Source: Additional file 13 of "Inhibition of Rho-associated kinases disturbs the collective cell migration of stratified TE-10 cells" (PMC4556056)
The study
The authors grow TE-10 cells, a line from a human esophageal squamous cell carcinoma, at high density on glass so that they pile up into a multilayered sheet. They scrape away about half of the sheet, film the remaining part, and test what Rho-associated kinases (ROCKs) and RhoA do in its migration.

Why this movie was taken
It is part of the drug experiments. The cells are treated with Y27632, a ROCK inhibitor (the paper gives 20 µM in one place and 5 µM in another; when it was added is not stated). Green is H2B-GFP, a histone fusion that labels nuclei; overlapping nuclei indicate more than one cell layer. Single panel, fluorescence only; a separate movie shows phase contrast. According to the methods, filming began 24 h after wounding and lasted 48 h, one image every 15 or 30 min; about 97 distinct frames suggest 30 min. No clock or scale bar is stated.

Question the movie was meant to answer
With ROCK inhibited, how do cells at the wound edge and in the multilayered region behind it move and stay arranged over two days, compared with vehicle-treated sheets?

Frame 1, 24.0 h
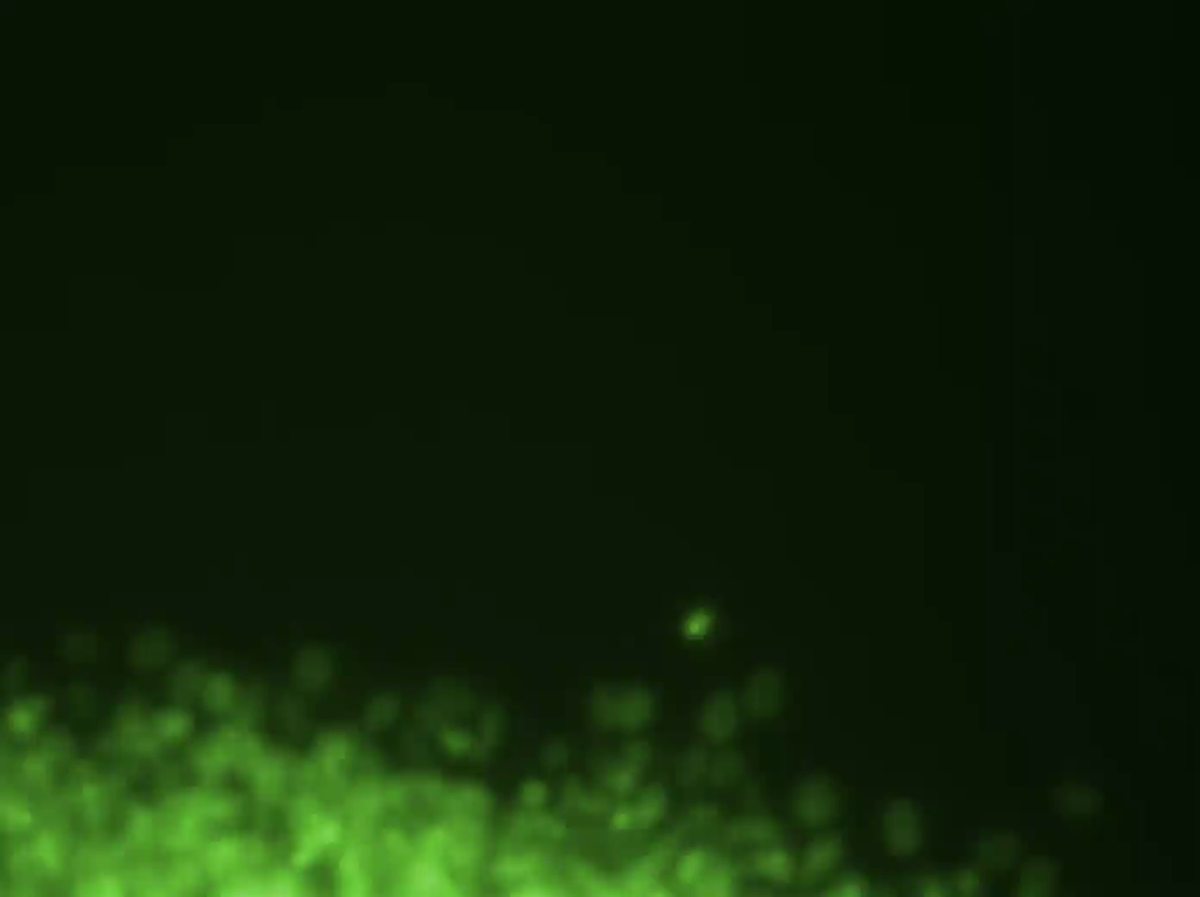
TE-10 cells, from an esophageal squamous carcinoma, keep enough of their epithelial character to pile into a stratified sheet held together by cell-cell junctions, with only the basal cells gripping the glass. Scraping away half the sheet gives those cells a free edge. In epithelia generally, edge cells then extend Rac- and Arp2/3-driven lamellipodia, while RhoA and ROCK raise myosin II activity, which retracts cell rears, tensions junctions and helps neighbours pull as a unit. Y27632 blocks ROCK, so the movie asks whether the sheet can still advance and keep its layers with that contractility reduced. H2B-GFP reports only nuclei; protrusions, junctions and myosin must be inferred.

At about 24 h after wounding, the sheet still has a multilayered body, where nuclei overlap into nearly continuous signal. Toward the wound it thins to a fringe of dimmer, separable nuclei, probably a single layer of spread cells. The margin is uneven, with several nuclei standing apart, though their cytoplasms may still touch. One small, bright, compact nucleus ahead of the edge could belong to a rounded, dividing or dying cell. Most of the wound holds no labelled nuclei. One frame cannot show whether this loose fringe reflects ROCK inhibition or ordinary spreading.

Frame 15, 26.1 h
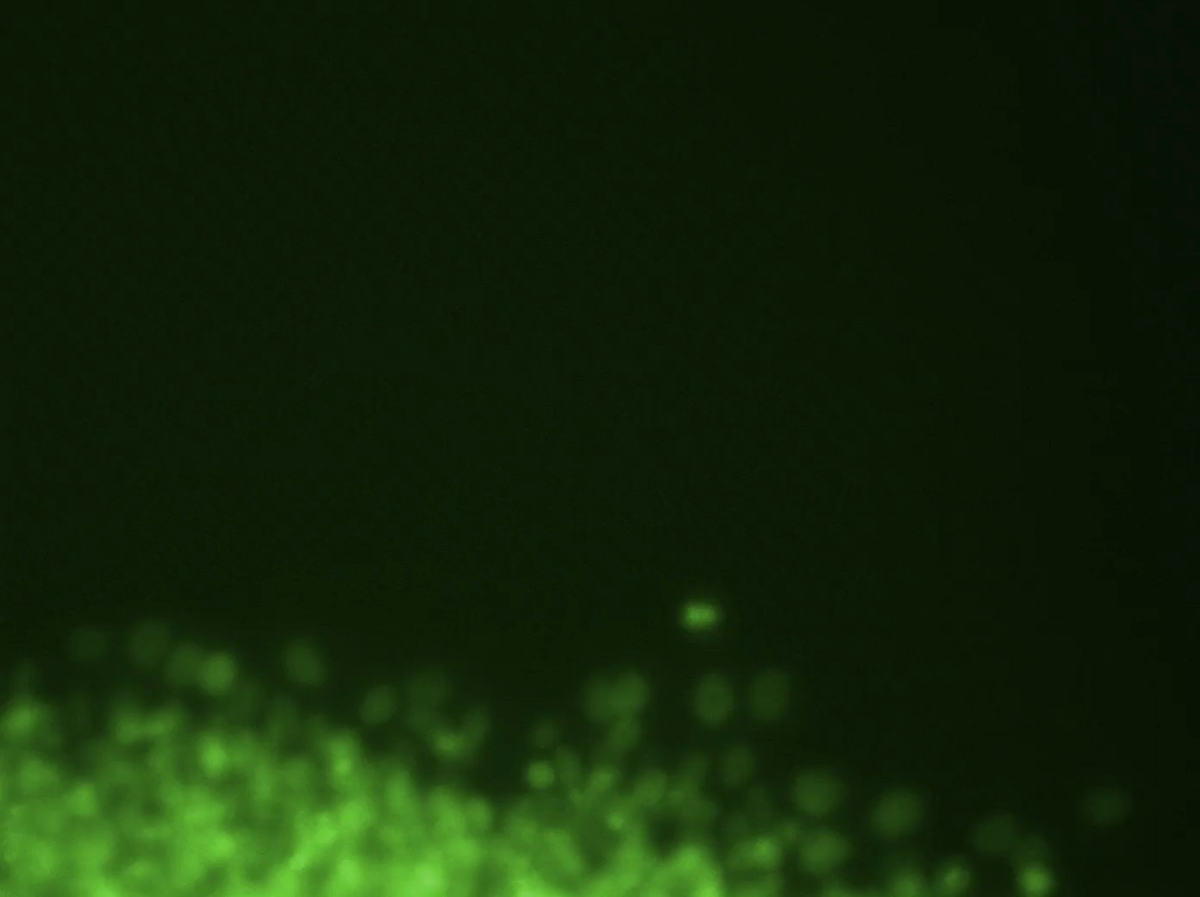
Over these two hours the TE-10 sheet barely advances. Most edge nuclei gain only a fraction of a nuclear diameter, and their movements differ: several inch toward the wound while the outermost nucleus on the sparse flank moves mostly along the margin. The edge cells are therefore motile, but this interval shows no strong collective push. Reduced ROCK-driven myosin tension could weaken both rear retraction and mechanical coupling between neighbours, though ordinary slow spreading of a crowded sheet would look much the same without a vehicle comparison.

Behind the edge, nuclei still overlap densely and the dimmer fringe keeps nearly the same neighbours, so ROCK inhibition has not visibly collapsed the layers or scattered the margin.

The compact nucleus ahead of the edge turns early, then stays condensed and almost stationary without separating into two daughters. That makes normal mitosis less likely and a rounded or dying cell more plausible; a mitotic arrest remains possible.

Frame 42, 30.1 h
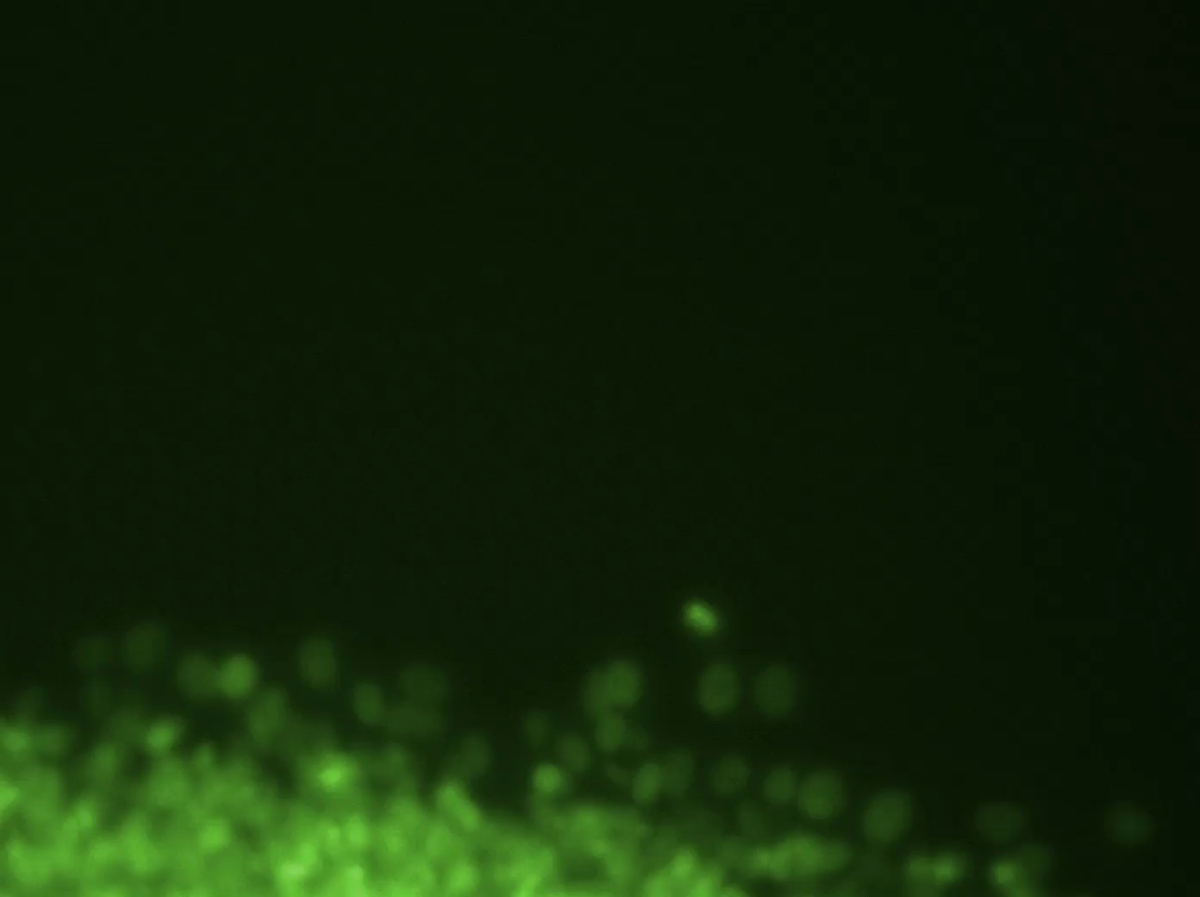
The TE-10 sheet gains almost no ground over these four hours; instead its cells rearrange behind a nearly stationary margin. Edge nuclei shift by less than a nuclear diameter, some along the margin in opposite directions, while the outermost cell keeps drifting outward along the sparse flank.

Just behind the edge, the overlapping nuclei recede and more single nuclei become distinguishable, widening the thin fringe. Most of this comes as one step at the end, near 30.1 h, when the layered body shifts back by about a quarter of a nuclear diameter. Phase contrast of the same field shows the same shift while marks on the dish stay still, so the cells really move and focus is not the cause. Basal cells may be spreading, or upper-layer cells withdrawing; with ROCK inhibited, weaker junctional tension could favour this loosening.

At 29.3 h, bar-shaped H2B signals appear at the front of the layered region and near the central edge cluster. They resemble metaphase plates, and the central one lies inside a rounded cell in phase contrast, so some cells still enter mitosis, although I cannot identify daughters.

The compact nucleus only turns, still condensed after six hours, making normal mitosis still less likely.

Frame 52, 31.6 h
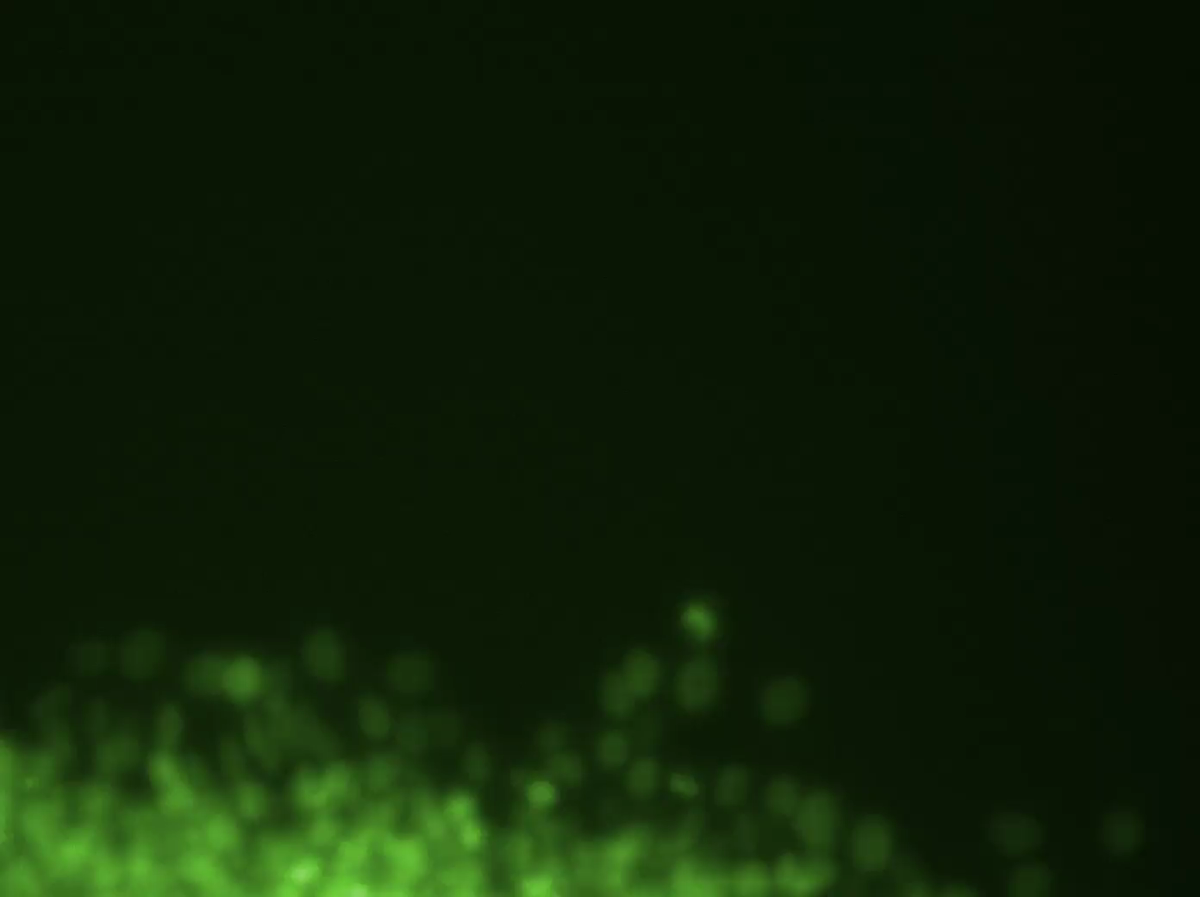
The thick body of the TE-10 sheet now pulls back from the wound while the foremost cells mostly hold their ground. Overlapping nuclei recede along much of the margin, and a bright group on the sparse flank slips out of view. Nearby flank nuclei also shift backward, and the outermost cell stops drifting outward. The body moves back by roughly half a nuclear diameter, in phase contrast as well as in the H2B signal, while marks on the dish stay fixed. The recoil is therefore real movement rather than stage drift or focus.

Several nuclei between fringe and body become elongated toward the wound, suggesting that cells are stretched between anchored front cells and a retreating mass still joined to them. Cell-cell adhesion and residual contractility, through incomplete ROCK inhibition or other myosin activators, could draw the upper cells back; weak basal traction could let them go. Nuclei alone cannot separate these.

In the central fringe, a small, bright, condensed H2B signal appears by 31.1 h. Phase contrast shows a smooth, rounded cell there, which favours early mitosis over death; no daughters are visible.

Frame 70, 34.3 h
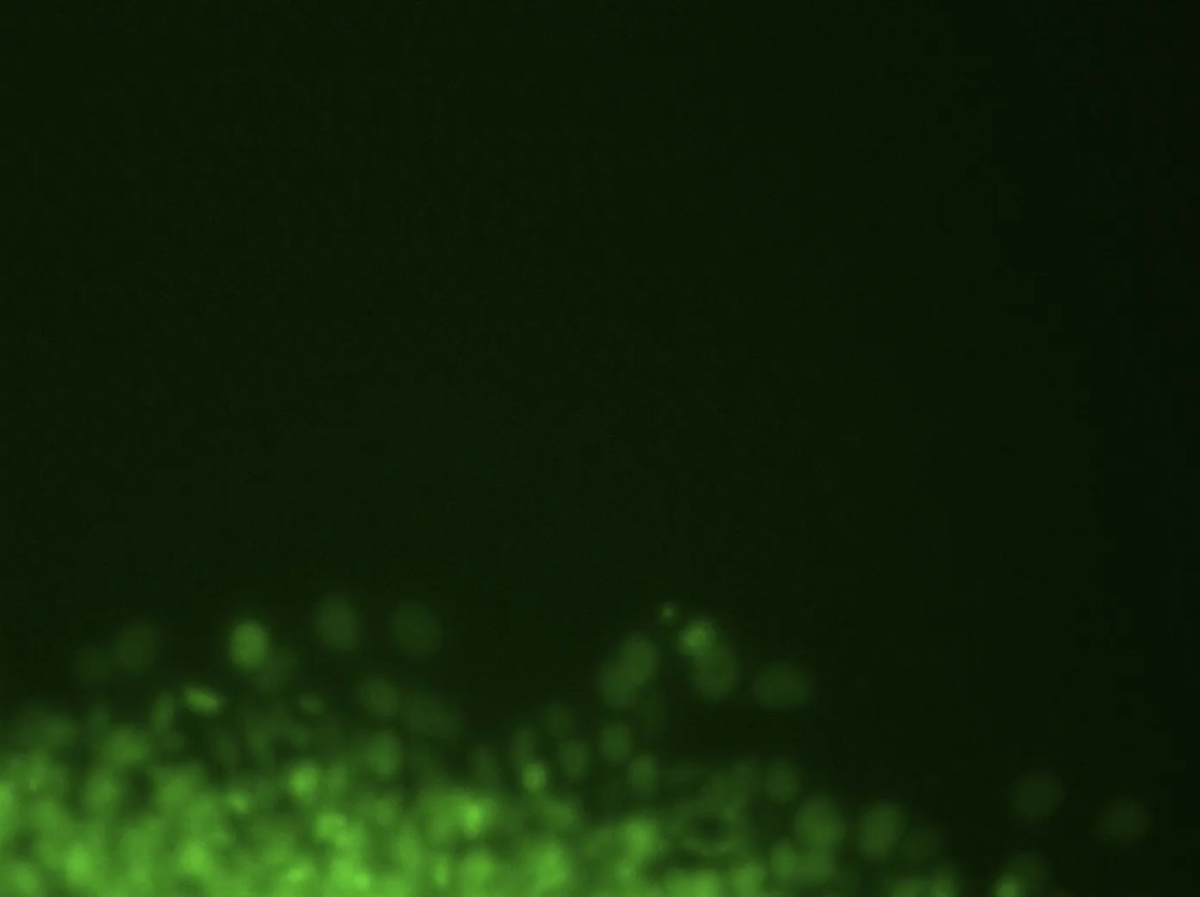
The TE-10 sheet first finishes its recoil, then begins to creep forward. The layered body slips back until about 32.5 h, bringing the whole retreat to roughly three quarters of a nuclear diameter, and then regains part of it. From about 33 h several leading nuclei advance by up to roughly one nuclear diameter, and two flank cells move the same way. The recoil was therefore temporary. Cells may have renewed their grip and protrusion while still joined to the body. Advance remains uneven, and this stretch alone does not show how much ROCK inhibition contributes. Sharper focus may exaggerate the gaps between nuclei in the body.

The rounded cell in the central fringe shows a metaphase plate by 32.8 h and is no longer round by 34.3 h, so it probably divided. A cell just behind the left margin also enters mitosis: its nucleus separates from a brighter neighbour, condenses by 33.4 h, and becomes bar-shaped by 34.3 h, a plate seen edge-on inside a rounded cell. Anaphase is not yet visible.

The long-condensed nucleus ahead of the edge, a granular, refractile body in phase contrast, meets the cell behind it by 32.2 h and sheds small chromatin specks. This fragmentation favours apoptosis over mitotic arrest, though death after failed mitosis remains possible.

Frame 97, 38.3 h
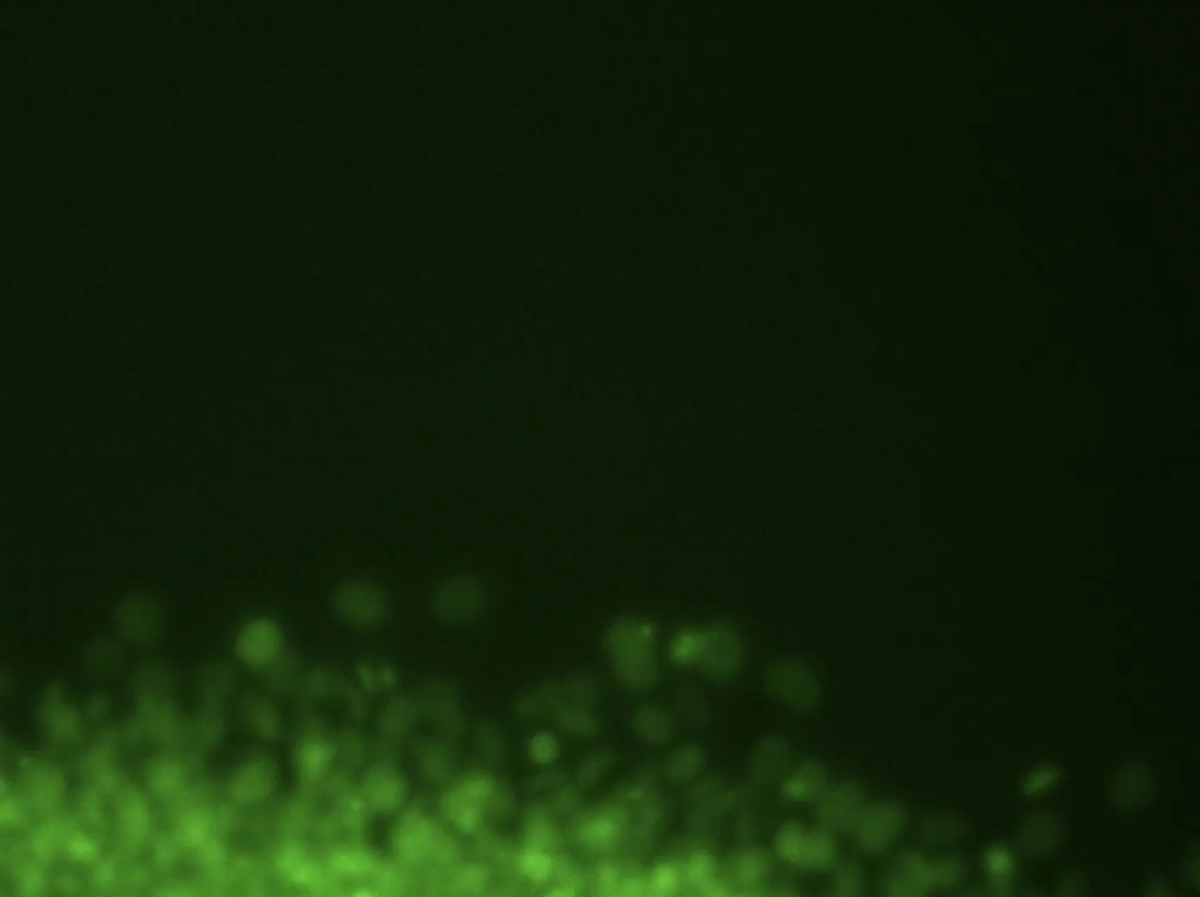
TE-10 cells divide at the loosened margin while the sheet creeps forward. The cell with the plate-like chromosomes completes anaphase by 35.0 h: one H2B mass lies wound-side of the other, and both dim and broaden by 35.6 h as daughter chromatin decondenses. By 38.3 h, condensed chromatin just behind the leading cells forms two touching bars inside a cell that is still a single round outline in phase contrast, more like prometaphase than anaphase. A flank cell has rounded with its chromatin in a metaphase plate. Chromosome segregation thus proceeds under Y27632. ROCK promotes myosin activity in the cleavage furrow, but nuclei cannot show whether cytokinesis finishes.

Several leading nuclei advance by roughly half a nuclear diameter, some also sideways, and the layered body moves up behind them, refilling part of the fringe. This fits cells still coupled front to back; division adds nuclei locally, but too few are seen to explain the advance.

The fragmented nucleus now lies among its neighbours, and a chromatin speck overlaps an adjacent nucleus. Neighbours are perhaps engulfing the debris, though cells spreading over or under it would look similar.

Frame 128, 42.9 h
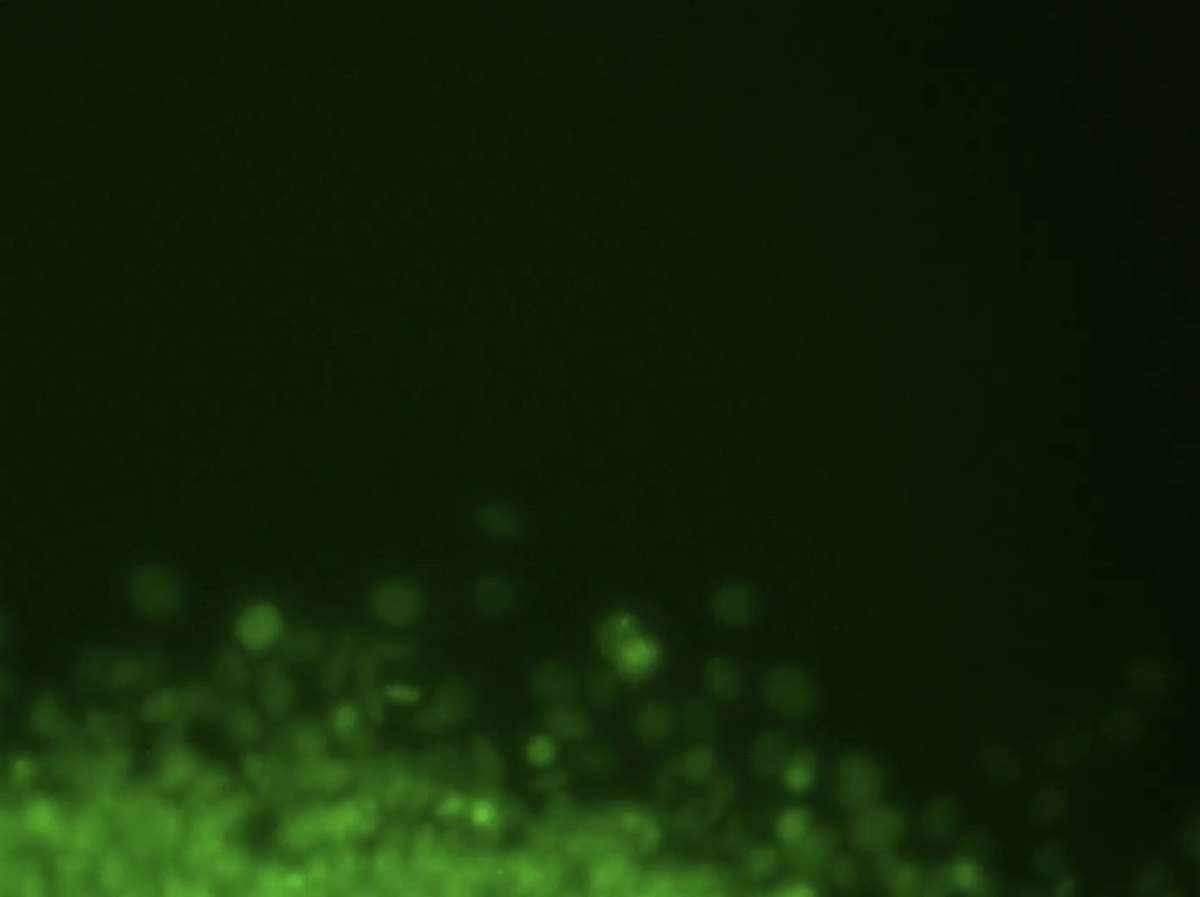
A cluster of TE-10 cells at the margin completes mitosis, and division now helps extend the front. The chromatin bars just behind the leading cells align into a single plate at 39.0 h and segregate by 39.4 h. The foremost cell creeps out by nearly a nuclear diameter, condenses by 41.4 h and segregates its chromatin by 42.1 h. By 42.9 h one daughter nucleus leads the sheet, while the other lies near the mother's starting position. A cell beside the fragmented nucleus and three flank cells also divide, several along axes pointing toward the wound. In phase contrast the foremost cell and the one beside the fragmented nucleus round up and pinch into two lobes, and their daughter nuclei move well apart and decondense. Cleavage furrows therefore still ingress under Y27632, through residual ROCK activity or other myosin activators. Spread, wound-elongated cells probably orient these spindles.

Most other leading nuclei gain little, while overlapping nuclei recede again and the separable fringe widens. Basal spreading or upper-layer withdrawal could cause this. The chromatin debris stays against its neighbour, still compatible with engulfment.

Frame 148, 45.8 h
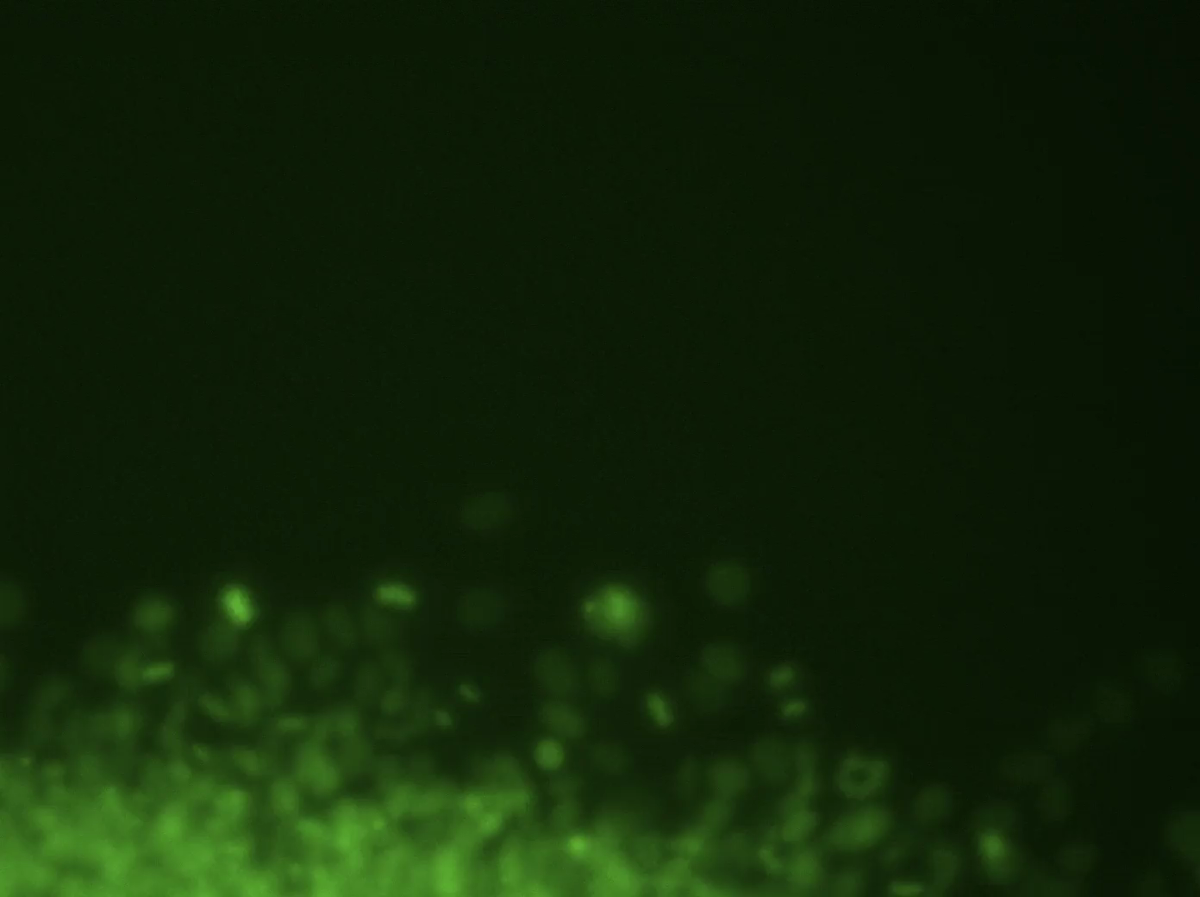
A wave of mitosis sweeps the thin fringe while the front stalls. Until 44.4 h the two large nuclei in the first row stay round. By 45.4 h both are metaphase plates, and by 45.8 h both have turned without separating, so their spindles are rotating before anaphase. Behind them and on the flank, two other plates split into paired masses by 45.8 h, and a flank nucleus forms a ring, probably a plate viewed down its spindle axis. Chromosome alignment and segregation still work under Y27632. Phase contrast shows many cells rounded at once along the margin, so the wave is not an effect of sharper focus. Wounding may have partly synchronised cell-cycle re-entry, with spreading relieving crowding; chance clustering remains possible.

The foremost daughter barely advances, consistent with division having provided much of its earlier step. Overlapping nuclei thin a little further, so these mitoses populate the fringe more than they push it forward.

Near the centre, the nucleus with chromatin debris moves most of a nuclear diameter toward the wound, and the speck travels with it. This strengthens engulfment, though surface attachment remains possible.

